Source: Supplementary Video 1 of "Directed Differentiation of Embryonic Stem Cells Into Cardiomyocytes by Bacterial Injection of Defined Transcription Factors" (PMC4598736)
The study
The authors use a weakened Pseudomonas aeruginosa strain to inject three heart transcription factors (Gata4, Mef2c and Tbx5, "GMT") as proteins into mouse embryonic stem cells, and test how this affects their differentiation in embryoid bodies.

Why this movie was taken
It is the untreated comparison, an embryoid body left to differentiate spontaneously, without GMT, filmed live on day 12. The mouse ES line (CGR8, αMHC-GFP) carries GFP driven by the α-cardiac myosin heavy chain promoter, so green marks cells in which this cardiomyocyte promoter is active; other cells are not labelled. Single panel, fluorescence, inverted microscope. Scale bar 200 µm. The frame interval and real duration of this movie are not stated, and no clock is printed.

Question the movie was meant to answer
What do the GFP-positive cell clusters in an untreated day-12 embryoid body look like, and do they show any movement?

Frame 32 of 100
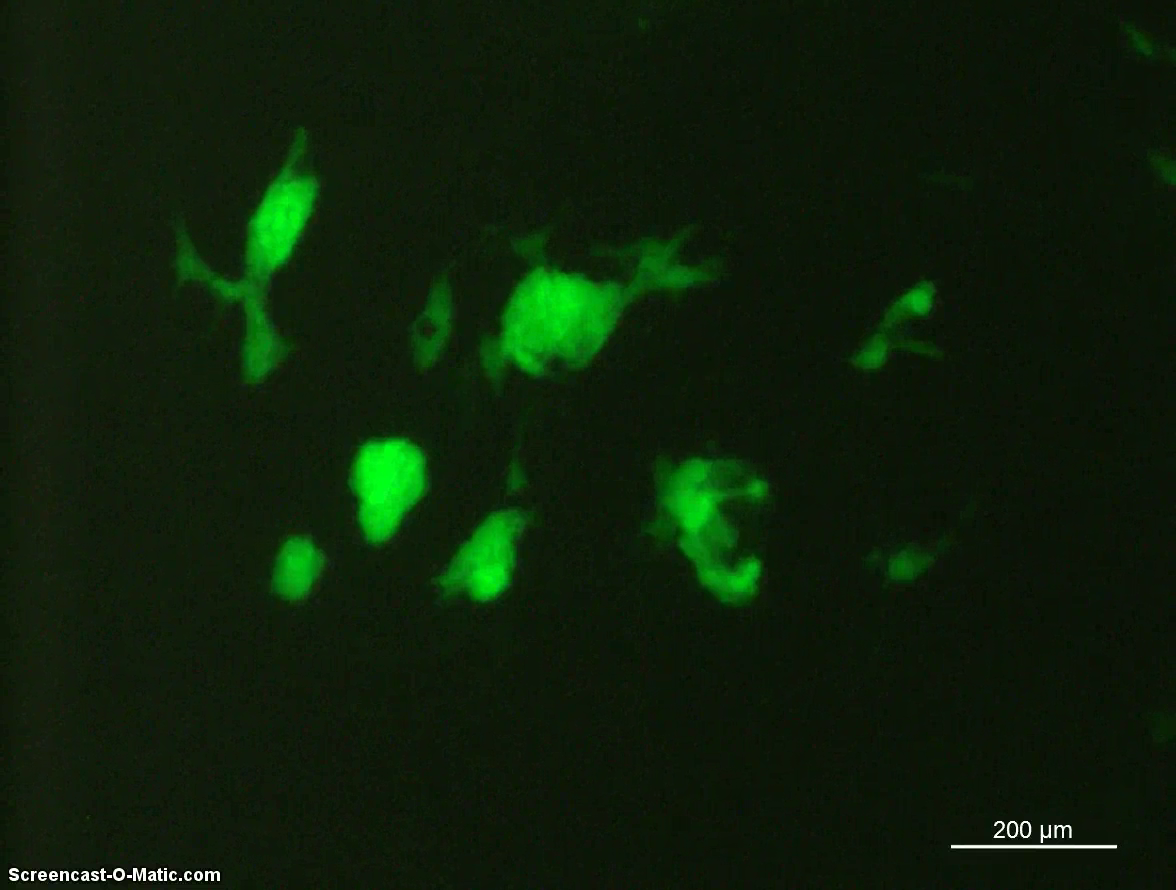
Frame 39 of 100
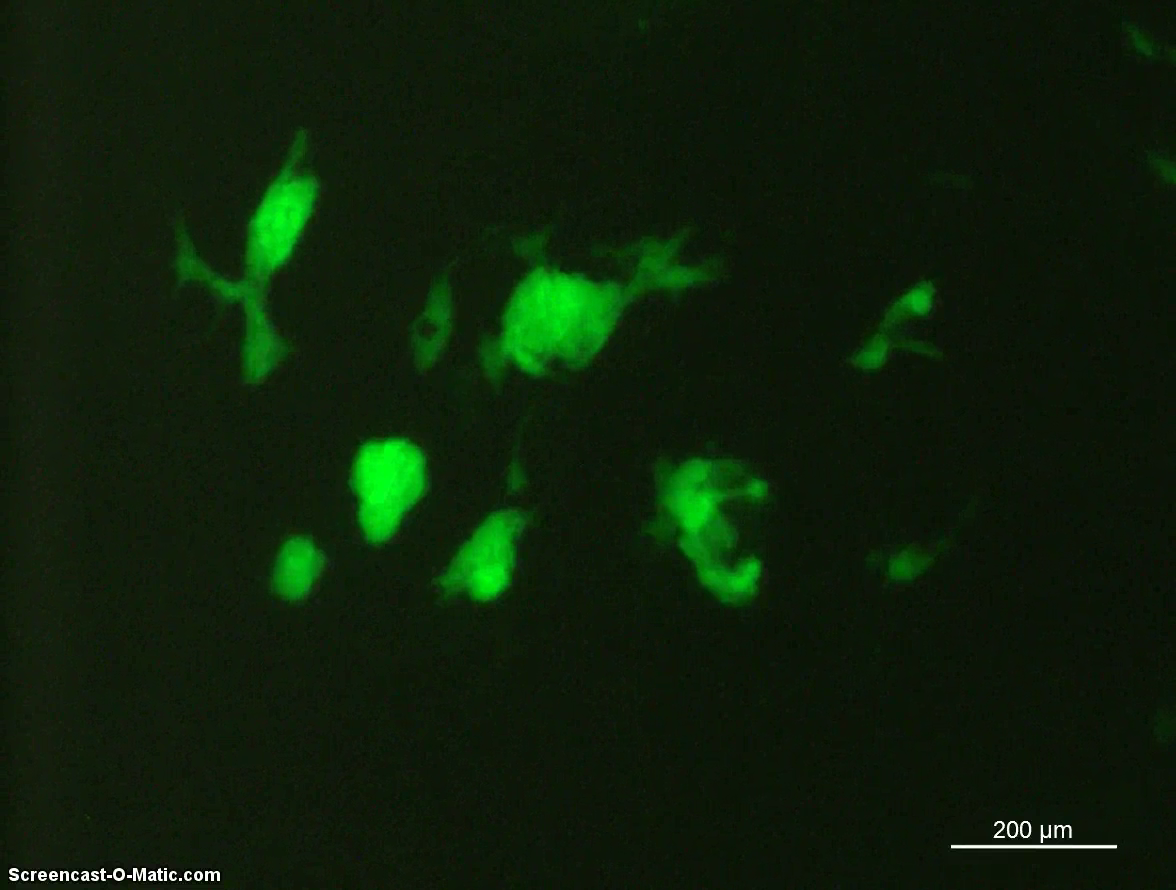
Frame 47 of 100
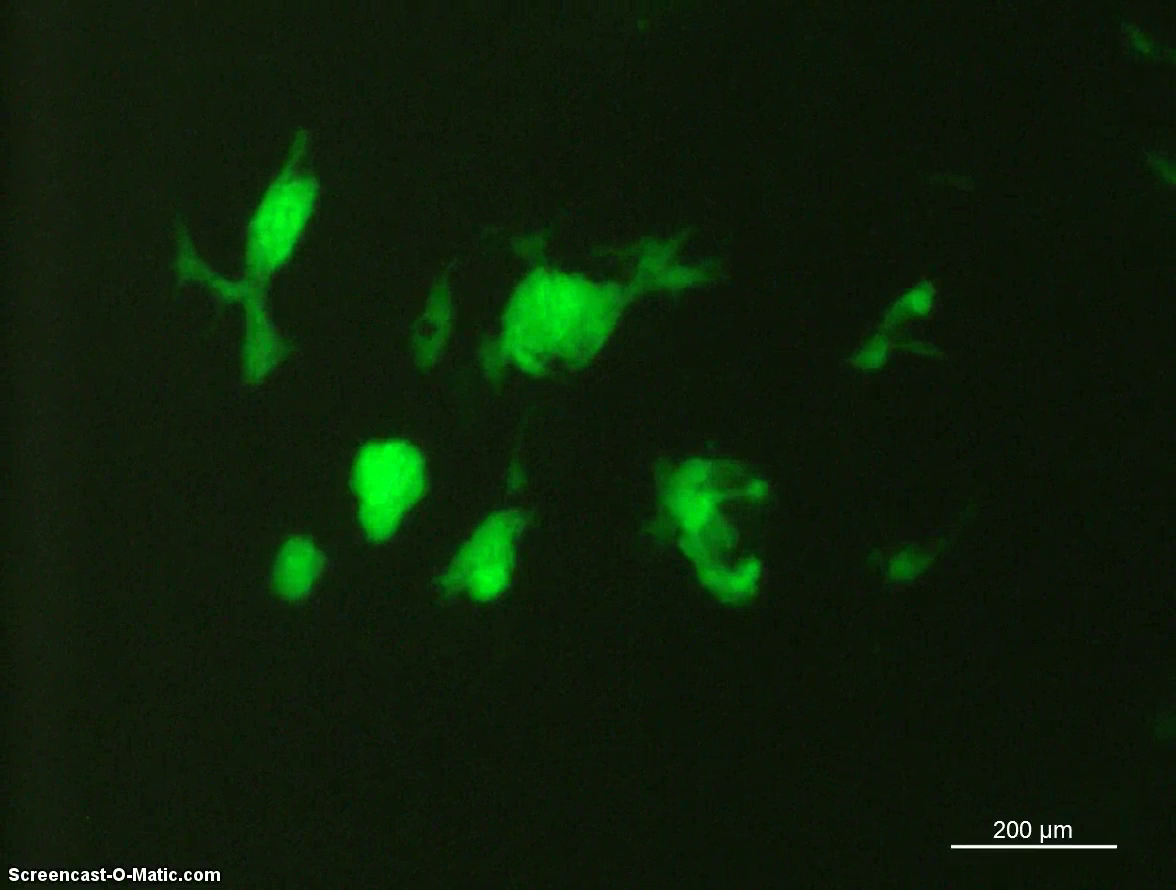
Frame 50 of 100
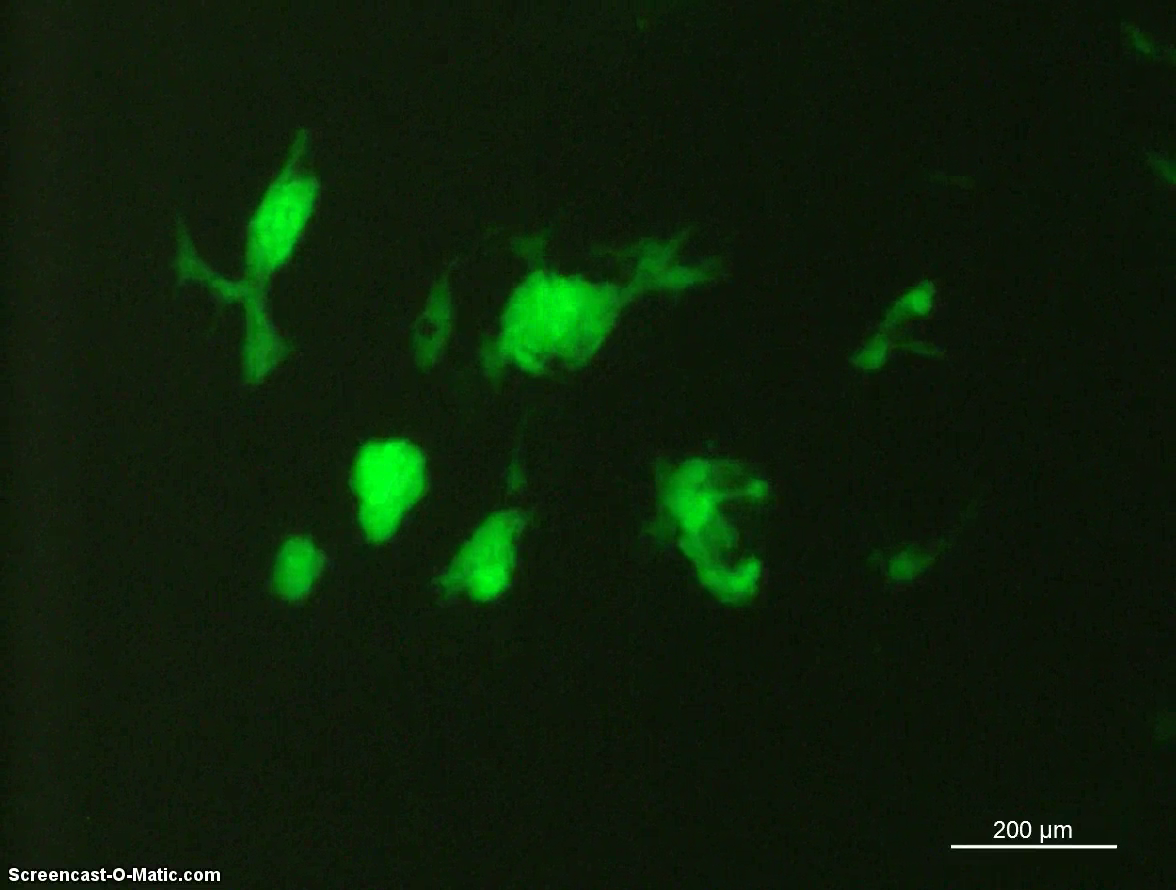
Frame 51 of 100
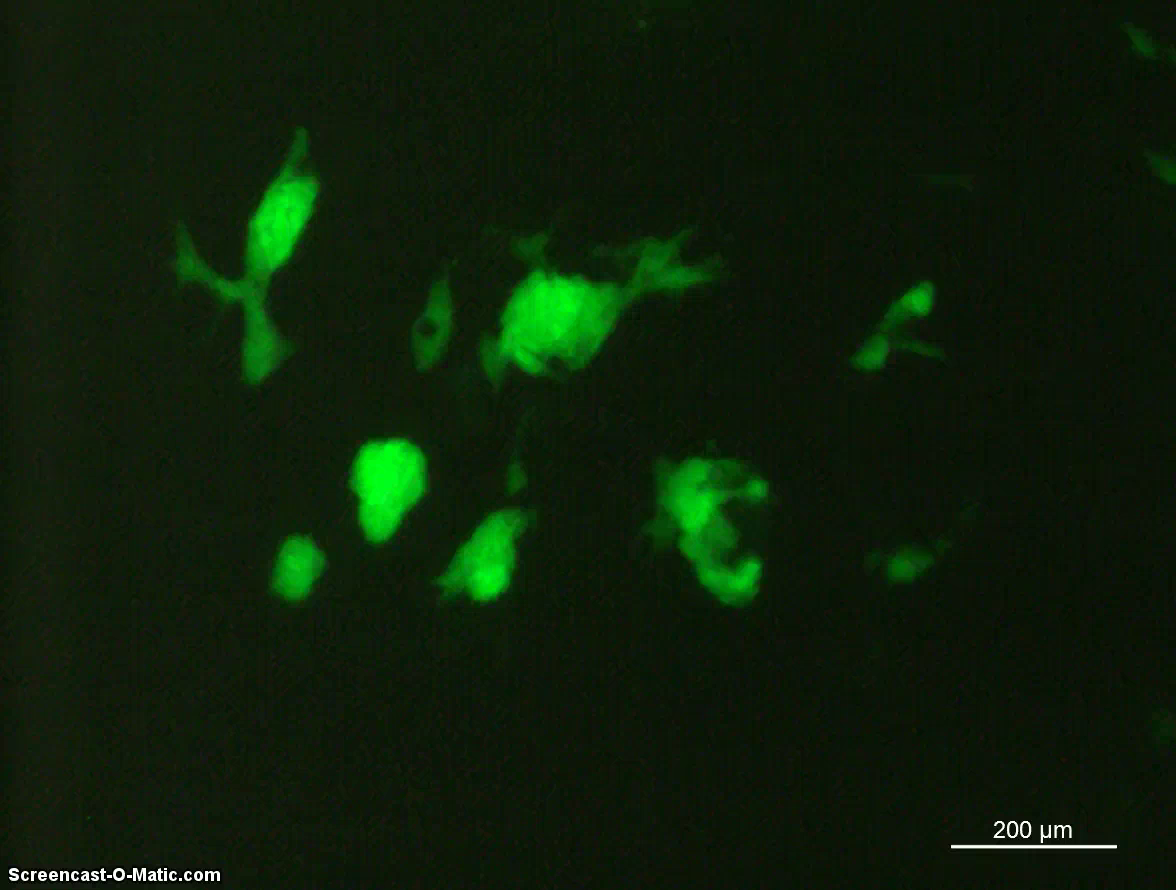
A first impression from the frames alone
The compact mass and the distant edge cell may share a 27-frame rhythm with a fixed five-frame lag. From the notes: the compact mass starts contracting at frames 47 and 74, 27 frames apart. The edge cell starts its outward pulls at about frames 25, 52 and 79, also 27 and 27 apart. The edge cell therefore follows the compact mass by about five frames in both rounds, a relation the notes and summary missed because they compared the edge cell with the large cluster (lags of about 12, 2 and 5). The large cluster itself is irregular (37, then 24). Cardiomyocytes can be entrained through coupled cells, so one pacemaker reaching both through unlabelled or out-of-view tissue is a plausible inference, and would mean that the field is less disorganised than it looks. The main problem is that no compact-mass beat is recorded near frame 20, where this rhythm predicts one. With only two paired events and edge onsets good to one or two frames, coincidence remains possible.

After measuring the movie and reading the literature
Two distant heart-cell groups: shared beat not shown
In one untreated stem-cell culture, a compact clump and a cell about 1 mm away both twitch every 24-28 frames or so, but only 2 of the cell's 3 twitches follow a clump twitch, and the apparently fixed five-frame delay changes with how onset is defined.

The test that would decide this, a longer recording with pacing or ablation, cannot be run, and the one check available inside the movie came out against the claim: 1 of 3 edge-cell pulls (frames 25-29) has no compact-mass beat before it. Only 2 pairings remain, from one cell pair in one untreated culture.

What is seen: four regions contract, a large cluster, a crescent, a compact mass and a dim cell cut by the right border. Each repeats its own movement pattern (correlations 0.82-0.94), so these are real twitches. The first reader's coarse timings are right: compact at 47 and 74, edge near 25-26, 52 and 79. But the first two edge pulls begin weakly and strengthen at 28 and 55, while the third is strong at once. The lags are 5 and 5 frames at low threshold, 8 and 5 at half peak, 5.9 and 3.4 by centroid. The image updates only about every 2-3 frames, and a codec refresh sits beside the onset at 52.

No compact twitch appears at 19-22. Injected beats show that one of 10% normal size would be detected, but 3-5% would not.

The treated sheet gives a control for precision. In Movie 2 the right side follows the left in 6 of 6 beats, by 1.0-2.2 frames by centroid, although half-peak onsets scatter by 0-4 frames. In Movie 3's light-field part it follows in 4 of 4 beats by 0.8-1.8 frames. Both seem to show the same field, so this is one sheet, not two.

Could chance do it? Some pair among four independent beaters matches within one frame in 40-82% of simulations, depending on the intervals assumed. Against my reading, a pair named beforehand matches in only 5-13%. This pair was noticed afterwards, and other pairs look as locked: compact to large (3, 2) and large to crescent (2, 2).

Also in the reader's favour, compact frames 1-4 resemble a weak beat (about 0.5) unlike other regions, which would fit one skipped beat. They match real relaxation tails poorly (0.26, 0.08), so the hint is weak.

Untested: any pacemaker, any coupling, and whether the edge cell contracts itself or is pulled from beyond the border.

The passages and figures examined in the source paper report beating areas but no timing between clusters. Fig. 10c confirms the untreated field. Fibroblast-linked heart cells that synchronise with lapses are known (PMC3123623). I conclude that similar periods are seen, while a fixed lag and common pacemaker are not shown.

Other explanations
1) Shared hidden pacemaker with the compact mass skipping a beat (about 12%). For: similar period; weak hint of a compact beat about two periods before 47. Against: no twitch of 10% or more near 20; the frames 1-4 pattern fits real tails poorly (0.26, 0.08); a strict 27-frame edge rhythm predicts an event near frames -2 to 2, and edge amplitude at 1-4 is 0.03, though a short event could be missed.
2) Loose grouping of all active regions, by weak coupling (about 10%). For: order compact, large, crescent/edge in round 2 and compact, large, edge in round 3. Against: in round 1 large and crescent start at 13-15 and the edge at 25-28; crescent is silent in round 3.
3) A direct link from compact to edge by mechanical traction (about 3%). Against: the cells lying between that were scanned, and the upper edge cell, show no detected events. Separately, the edge movement itself may be passive pulling by muscle beyond the border; the cell is cropped, so this is undecided and compatible with all the above.
4) Codec, drift or splice creating the beats (<2%): patterns are local, repeat and relax. The codec does blur the onset at 52.
Remaining about 3%: other.

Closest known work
Nearest, opened in passages: PMC3123623. Cardiomyocyte networks joined by fibroblasts synchronise with added delay (0.7-11 ms over 120-180 um) and sometimes lose and regain synchrony. Same: coupling through non-muscle cells, with lapses. Differs: recorded electrically, many beats, much shorter distances.
PMC8178324 (opened in passages): single mouse primary cardiomyocytes have widely spread intervals (mean 0.12-5.3 s) and synchronise on clustering; supports separate beaters having their own intervals, no 1 mm relation.
PMC4710702 (opened in passages): calcium synchrony within human iPS cardiomyocyte clusters varies; within-cluster only.
PMC8633008 (opened in passages): beating areas in mouse EBs measured; passages returned give no cluster-to-cluster timing.
Left as new: nothing established; long-range (about 1 mm) intermittent following would be a new case of a known kind if proved.

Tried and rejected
Raw PCA traces: dominated by the codec refresh at 50-51; replaced by beat templates. Thresholded area of the edge cell: too noisy. Earlier statement that compact movement near 20 is under 3% of a beat: withdrawn, because injection shows 3-5% is undetectable. Frames 1-4 as a beat tail: downgraded after poor match to real tails. First chance simulation: repeated without the tested pair's intervals and with uniform ones. Half-peak onsets as a lag measure: scatter 0-4 frames in a sheet with a steady centroid lag. Movie 3 event detector failed after frame 92 because brightness was changing; reanalysed from frame 108. Cross-correlation: not used, two or three events add nothing beyond onsets. Conversion to seconds: frame rate not stated.

